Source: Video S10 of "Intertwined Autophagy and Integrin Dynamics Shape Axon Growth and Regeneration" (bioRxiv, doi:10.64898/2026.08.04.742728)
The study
The authors culture explants of dorsal root ganglia (DRG) from adult mice, cut the axons with a needle, and film autophagic vesicles and β1-integrin in living axons and growth cones, uninjured or injured.

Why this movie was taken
It belongs to a set (Videos S9–S12) comparing vesicle movement in growth cones before injury and 2 h after axotomy. The mice carry a tandem RFP/EGFP-LC3B reporter; the RFP signal marks autophagic vesicles (autophagosomes and autolysosomes). In the other movies of the set, a far-red antibody marks β1-integrin. From the order of the figure panels, this is probably LC3-RFP in a growth cone 2 h after axotomy, but the file is not labelled, so marker and injury state are unsure. One panel, fluorescence in grey. The white outline is probably the region analysed; coloured circles and lines are automated TrackMate detections and tracks, a different colour per track. Spinning disk confocal, 1 frame per second, clock 0 to 119 s. Scale bar probably 10 µm, as in the matching figure.

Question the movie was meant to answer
How do the labelled vesicles move within the growth cone over two minutes, how far, and where?

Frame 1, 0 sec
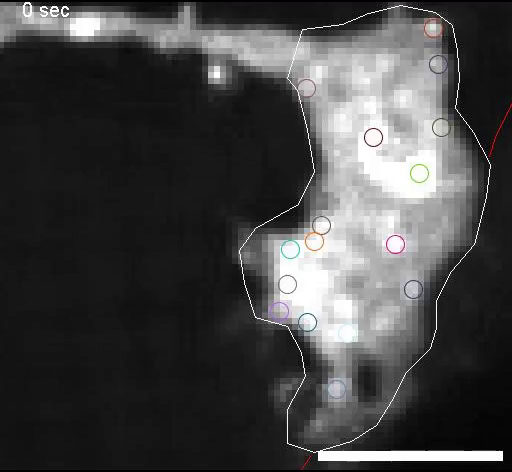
An adult mouse sensory axon enters as a thin shaft, probably about 2 µm wide, and opens into a broad terminal roughly 24 µm long if the scale bar is 10 µm. If the marker is RFP-LC3B, the signal reports both LC3 dissolved in the cytosol and LC3 on autophagic membranes. RFP tolerates acid, so it stays visible after autophagosomes fuse with lysosomes, and this channel alone cannot tell the two apart.

In other neurons, autophagosomes form often in distal axons, move bidirectionally at first, then acquire sustained dynein-driven transport along microtubules toward the soma, acidifying on the way. Cutting an axon disrupts its cytoskeleton, and the stump must rebuild a growth cone. The movie asks whether vesicles here leave, roam or stay confined.

The terminal is already heavily loaded. LC3 signal concentrates in a curved central mass and in a lobe on the shaft-facing side, probably clustered vesicles too crowded to resolve. Fainter puncta reach the margins, and one bright body lies in the shaft. Dark pockets may be organelles or vacuoles that exclude the reporter. The swollen shape, with few visible filopodia, would fit a recently injured tip, but cannot establish injury, and one frame gives no direction of movement.

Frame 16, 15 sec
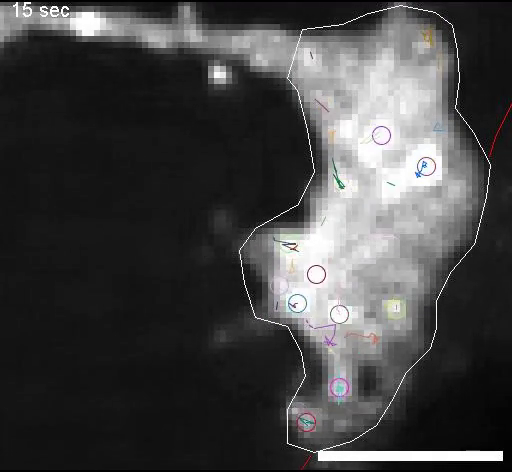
Vesicles in the terminal jostle locally instead of leaving. Most tracks span well under 2 µm and several fold back on themselves; the longest, including one along the shaft-facing margin, reach roughly 2 µm. In other neurons, dynein carries autophagosomes at about 0.5 µm/s, so a sustained run would have covered some 7 µm in this time. No track enters the shaft, and the bright body there barely moves.

The central crescent reorganises into separate bright bodies, supporting a cluster of vesicles over one large organelle. The cluster in the shaft-facing lobe also changes shape, its dense part extending toward the terminal's centre. A punctum near the narrow distal end only jitters in place.

Crowding, tethering to actin, or opposing motors pulling briefly on disordered microtubules could each cause this; the movie cannot separate them. In such dense regions, the tracker may also break or swap paths, so short tracks alone do not prove confinement.

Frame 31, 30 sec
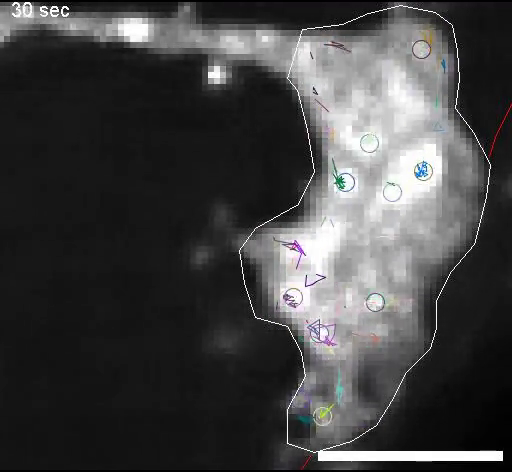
The bright body in the axon shaft shows that motors here can still haul cargo quickly. After resting for about 5 s, it runs roughly 2.6 µm toward the terminal within 2 s, about 1.3 µm/s, then stalls and slips back about 0.8 µm by 30 s. That burst speed fits kinesin-driven transport on microtubules, and the return could be dynein winning briefly or drift back under tension. If this is an autophagic vesicle, it is moving bidirectionally, not yet committed to the soma.

Inside the terminal, vesicles remain local. The body on the shaft-facing margin, which had travelled almost 2 µm, now only rattles in place, as does the one in the central cluster. That cluster merges and then resolves into an elongated mass, so its members probably shuffle within a crowd. Near the distal end, two puncta fade and another appears close by, through movement or a change of focus. The contrast with the shaft favours crowding, tethering or disordered tracks in the terminal over a general loss of motor activity.

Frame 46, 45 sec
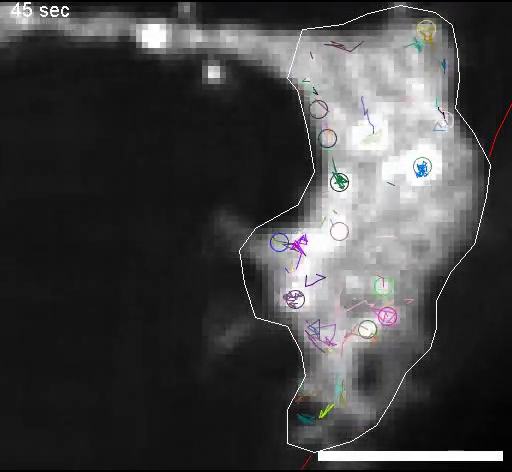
Vesicles in the terminal still mostly rattle in place, but one shows that short directed moves are possible there. From about 35 s, a body near the shaft entrance travels roughly 2 µm deeper into the terminal in 10 s, advancing, stalling, then covering about 1 µm in the last 3 s. It joins a neighbour in one compact bright spot; fusion, clustering and overlap in depth look the same here. Such pauses fit brief motor engagement in a crowded place, so confinement is not absolute. The central mass contracts to a bright body with a dimmer shoulder, while tracks in the shaft-facing lobe remain knots.

The body in the shaft regains the ground it lost, moving about 1 µm toward the terminal, mostly between 32 and 35 s, then creeping, with no commitment to the soma.

Thin, faint processes beside the lobe change shape and may be motile filopodia, which weakens my earlier suggestion of a filopodia-poor, recently injured tip.

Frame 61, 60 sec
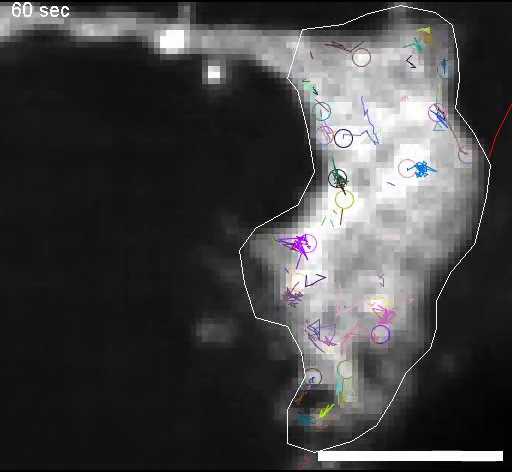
Vesicle clusters in the terminal loosen and regroup, with little net travel. The compact central body dims by 50 s and spreads, and by 60 s bright, patchy signal extends across the centre and along the shaft-facing margin into the lobe. Vesicles are probably shuffling between clusters, although shifts in depth could contribute. The spot formed when two bodies met also loses its compact shape, which favours temporary clustering or overlap over lasting fusion.

Mobility varies locally: a faint punctum at the outer edge is tracked about 1.7 µm away from the shaft entrance, mostly between 52 and 55 s. That speed, near 0.5 µm/s, fits a brief motor-driven run if the links are correct, while many neighbouring tracks remain knots.

The body in the shaft advances another 1.1 µm toward the terminal in two steps after 50 s. A punctum beside the shaft stays put, arguing against stage drift. Motors still move this cargo away from the soma, intermittently.

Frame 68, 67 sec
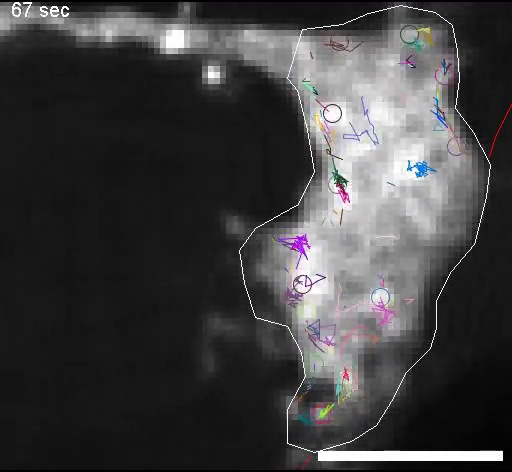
The vesicle population keeps rearranging without dispersing. The patchy signal that had spread across the terminal's centre still forms a continuous band at 64 s, then breaks up over about 3 s into separate bodies: one near the shaft entrance, one central, others along the shaft-facing margin and in the lobe. This resembles the earlier loosening and regrouping of loose vesicle clusters. However, the outer margin and the centre dim together within one second at 65 s, by roughly a fifth and a twelfth, and the isolated punctum beside the shaft weakens too. A small focus or illumination shift therefore probably contributes to the break-up, and how much the vesicles really separate is uncertain. Tracks at the central and marginal bodies remain knots about 1–1.5 µm across, which favours crowding or tethering there.

Directed travel pauses. The outer-edge punctum does not extend its run, and detections there fall back slightly. The shaft body jitters by about half a micrometre but nets only about 0.1 µm, so its motors are making no progress.

Beside the lobe, a faint, rounded patch becomes a thin process linked to the lobe, then bends, supporting motile filopodia while vesicles inside go nowhere.

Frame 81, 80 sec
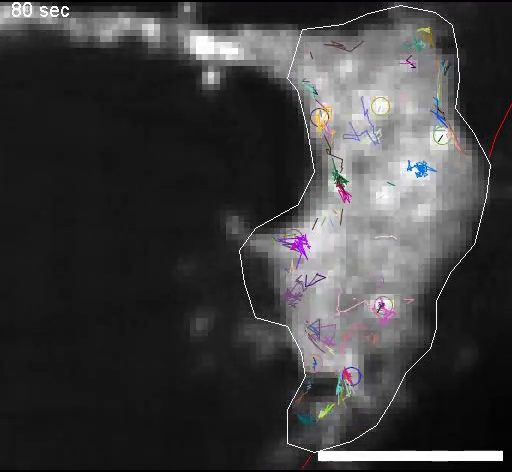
Cargo leaves the terminal and enters the axon, the clearest soma-directed transport so far. A vesicle or small cluster stretches along the shaft-facing margin near the entrance at 74–75 s, reaches the entrance by 77 s, crosses it at 78 s and stands alone inside the shaft at 79 s. By 80 s it abuts the bright shaft body. It covers about 5–6 µm in 4–5 s, roughly 1.2 µm/s, which fits a dynein run, though faster than the 0.4–0.5 µm/s average reported for autophagosomes in other neurons (PMC5385568). The margin it leaves becomes dimmer, as expected if material moved out, though identity rests on following one bright spot between frames 1 s apart.

The shaft body meanwhile hops about 1 µm toward the terminal between 69 and 71 s, then creeps, so the two cargoes meet head-on. The signal stretched over about 2.5 µm at 80 s is thus most simply two bodies side by side; tubule formation is less likely. The opposite movements argue against a single bulk flow.

Central vesicles form a diagonal band by 78 s, then resolve into separate puncta, again suggesting reversible clustering. The lobe loses the last of its dense mass and its outer part darkens, while the rest of the terminal also dims slightly, so vesicle redistribution, edge retraction and defocus all remain possible.

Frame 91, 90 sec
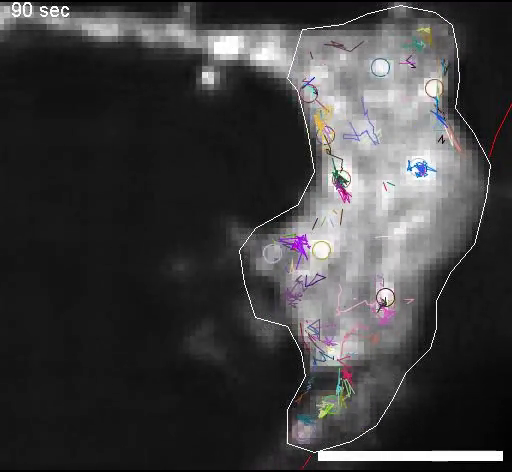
The cargo that came out of the terminal does not go on to the soma; it parts from the shaft body and heads back. Just after 80 s the two form one stretched signal. A smaller body already shows about 1.4 µm ahead of the main one at 84 s, the signal closes up again, and from 88 s the smaller body separates for good, standing about 2 µm ahead and nearly at the entrance by 90 s. It has moved about 2 µm toward the terminal while the main body creeps only about 0.5 µm. If it is the same cargo that arrived at 80 s, its motors reversed from dynein-like to kinesin-like within seconds; exchange of material while the bodies touched cannot be excluded. The stationary punctum beside the shaft argues against drift.

Inside the terminal, vesicles regroup again. From 85 s signal gathers around the central body and the shaft-facing margin, then resolves by 90 s into separate spots and short streaks. These streaks may be vesicles aligned on cytoskeletal tracks, or tubules. The central body's track stays a tight knot despite its changing brightness, which favours tethering or crowding, with depth shifts possible. Signal also appears near the distal tip, but its source cannot be traced.

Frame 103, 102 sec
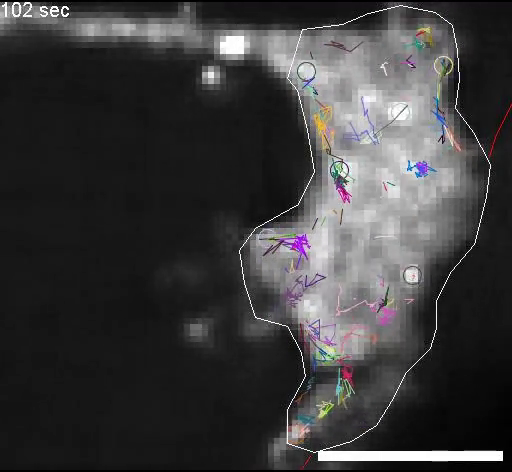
The cargo at the entrance shuttles instead of choosing a direction. The leading body blurs into the entrance by 94 s. From 98 s a fainter spot there moves back toward the main body, about 2 µm in 3 s, and at 101 s the two touch, stretching the signal to more than 2 µm; by 102 s the main body is compact again. If this is the same cargo, dynein and kinesin are taking turns on it within seconds, with no net export. The main body slips back slightly, then advances, gaining only about 0.3 µm.

Vesicles in the terminal spread into a more even, mottled field, while one makes another short directed move. From 98 s a body in the proximal half is tracked about 2 µm toward the outer margin in 4 s, with a slight retreat at the end. That pace, near 0.5 µm/s, suggests brief microtubule transport if the links are correct. The central body's track remains a tight knot as its signal weakens by 102 s. The bright streaks seen at 90 s do not persist, which favours passing alignments of vesicles over stable tubules.

At the distal tip, signal extends beyond the earlier edge from about 96 s, probably a small protrusion or process coming into focus, while the punctum behind it barely shifts.

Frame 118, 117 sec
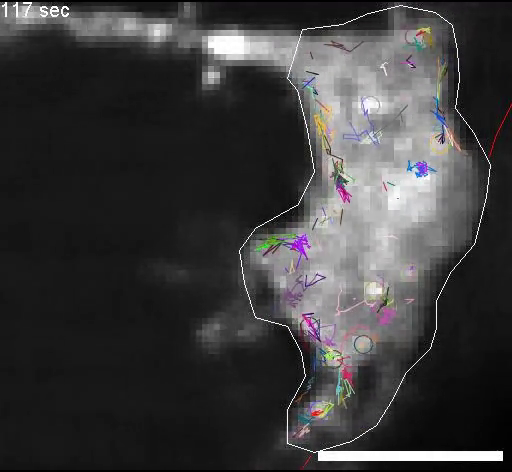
The shaft again carries cargo toward the soma, but only briefly. A body reappears near the entrance at 103 s and reaches the terminal's edge by 108–110 s. It then retreats about 2 µm in roughly 4 s, near 0.5 µm/s, which fits dynein transport, and by 115 s it joins the main body in one elongated signal, through contact, overlap or fusion. As it approaches, the main body moves the other way, about 0.7 µm toward the terminal, then slips back, so a uniform shift of the shaft is excluded. This is the third time that cargo near the entrance has come back to the main body, after about 80 and 101 s. If it is one cargo, it is shuttling over about 3 µm between terminal and shaft body; the main body may be an obstacle to leaving, or the two may exchange material.

Inside the terminal, vesicles gather again: separate central spots at 112 s become a broad bright patch by 117 s, just distal to the tight knot. A body in the proximal half stays put from 107 s. Near the distal end a bright body appears by 110 s, while the signal beyond the tip fades by 117 s, through retraction or defocus.

Most vesicles still shuffle within about 2 µm; cargo has left the terminal, but none travels on toward the soma.

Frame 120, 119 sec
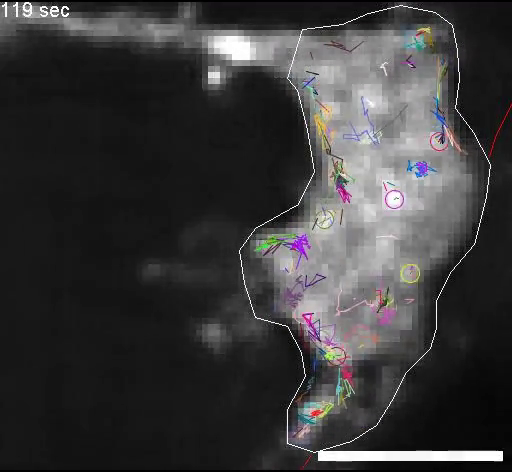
The central vesicle gathering loosens again almost as soon as it formed. The broad patch distal to the tight knot dims within 1 s, and by 119 s a compact body stands out within it, barely displaced. The centre and the lobe dim together by nearly a tenth between 117 and 118 s, so a small change of focus probably explains much of this loss, with vesicle movement in depth also possible; some earlier regroupings may share that cause. The compact body's unchanged place fits a vesicle cluster that stays put while its surroundings fade. A bright spot in the distal half fades too, with no clear exit path.

In the shaft, the joined cargo shifts only about 0.3 µm toward the terminal and stays elongated, so its retreat did not become sustained travel to the soma.

The movie ends with motors able to drive short runs both ways, and even to carry cargo out through the entrance, but most tracked vesicles held within about 2 µm and the exported cargo did not commit to the soma. Crowding, tethering and disordered microtubules remain unseparated, and this movie alone cannot attribute the confinement to injury.

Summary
Autophagic vesicles, if the signal is RFP-LC3, fill this axon tip and mostly shuffle locally, with occasional short motor-driven runs. Vesicles start in dense clusters in the centre and shaft-facing lobe (0 s). These clusters loosen and regroup (about 45–67, 78–90 and 112–119 s), probably through local movement, but the terminal also dims abruptly over 64–67 s and 117–118 s, so focus shifts explain part of it. Some bodies run about 2 µm at roughly 0.2–0.5 µm/s, deeper into the terminal (35–45 s) or toward the outer margin (98–102 s), while one central site stays a tight knot of tracks.

In the shaft, a bright body advances about 8 µm toward the terminal by 102 s, in bursts and pauses. At 75–80 s another cargo leaves the terminal along the shaft-facing margin, crosses the entrance and meets this body, covering about 5–6 µm at roughly 1.2 µm/s. It does not continue to the soma: a smaller body returns to the entrance by 90–93 s, and cargo comes back to the shaft body at about 101 s and 114 s. Kinesin and dynein on microtubules probably drive these opposing moves. Motors therefore work, but crowding, tethering or disordered microtubules could limit travel in the terminal.

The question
Largely answered for this cell. Most tracked vesicles stay within about 1–2 µm, with a few reaching roughly 2–2.5 µm. They rattle or reverse in the centre, lobe and distal end, and move more directionally along the margins and in the proximal half; the accumulated tracks at 67, 102 and 119 s show this best. The longest run is the exit at 75–80 s. The tracks shown stay within the outline, so they miss its course in the shaft; one brief export happened, but no sustained travel to the soma. Crowding and broken tracks make distances minimum estimates.

Marker, injury state and vesicle maturity remain unconfirmed. The diffuse signal filling the whole terminal is shared with Video S9 and unlike the sparse puncta of S11 and S12, which supports LC3. In S9, probably the uninjured counterpart, tracks accumulate over about a quarter of the terminal, against less than a tenth here. That would fit reduced movement after injury, but it is one growth cone each, unlabelled, with different detection sizes, so no injury effect can be concluded.

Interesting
1. *A cargo that leaves and comes back.* Cargo exits, meets the inward-moving shaft body, and returns toward the entrance; two more approaches follow. The shaft body's own advance opposes the soma-directed transport usual for axonal autophagosomes. It could be an autolysosome delivered to the tip, or a stalled vesicle that obstructs others. The movements are clear; whether one cargo makes all the trips, and what it is, are not. Image EGFP alongside RFP with a lysosome marker, photoconvert single vesicles, and inhibit dynein or kinesin.

2. *Shared paths at the margins.* Separate short tracks line up over about 5 µm along both margins (102, 119 s), and the exiting cargo used the upper part of the shaft-facing one, suggesting looped or bundled microtubules. Moderate to low confidence, because detection may favour the edges, where vesicles are less crowded. Label microtubules and EB3 comets, then depolymerise them with nocodazole.

3. *The lobe empties as processes appear.* The lobe loses its dense mass by about 80 s and about 40% of its signal over the movie, against about 20% elsewhere, while thin processes and spots lie beyond it by 119 s. The general loss is probably bleaching or focus; the extra loss could be vesicles clearing from a remodelling edge, or local defocus. Low confidence in a link. Film in 3D with membrane and actin markers, and photoactivate the lobe's vesicles.

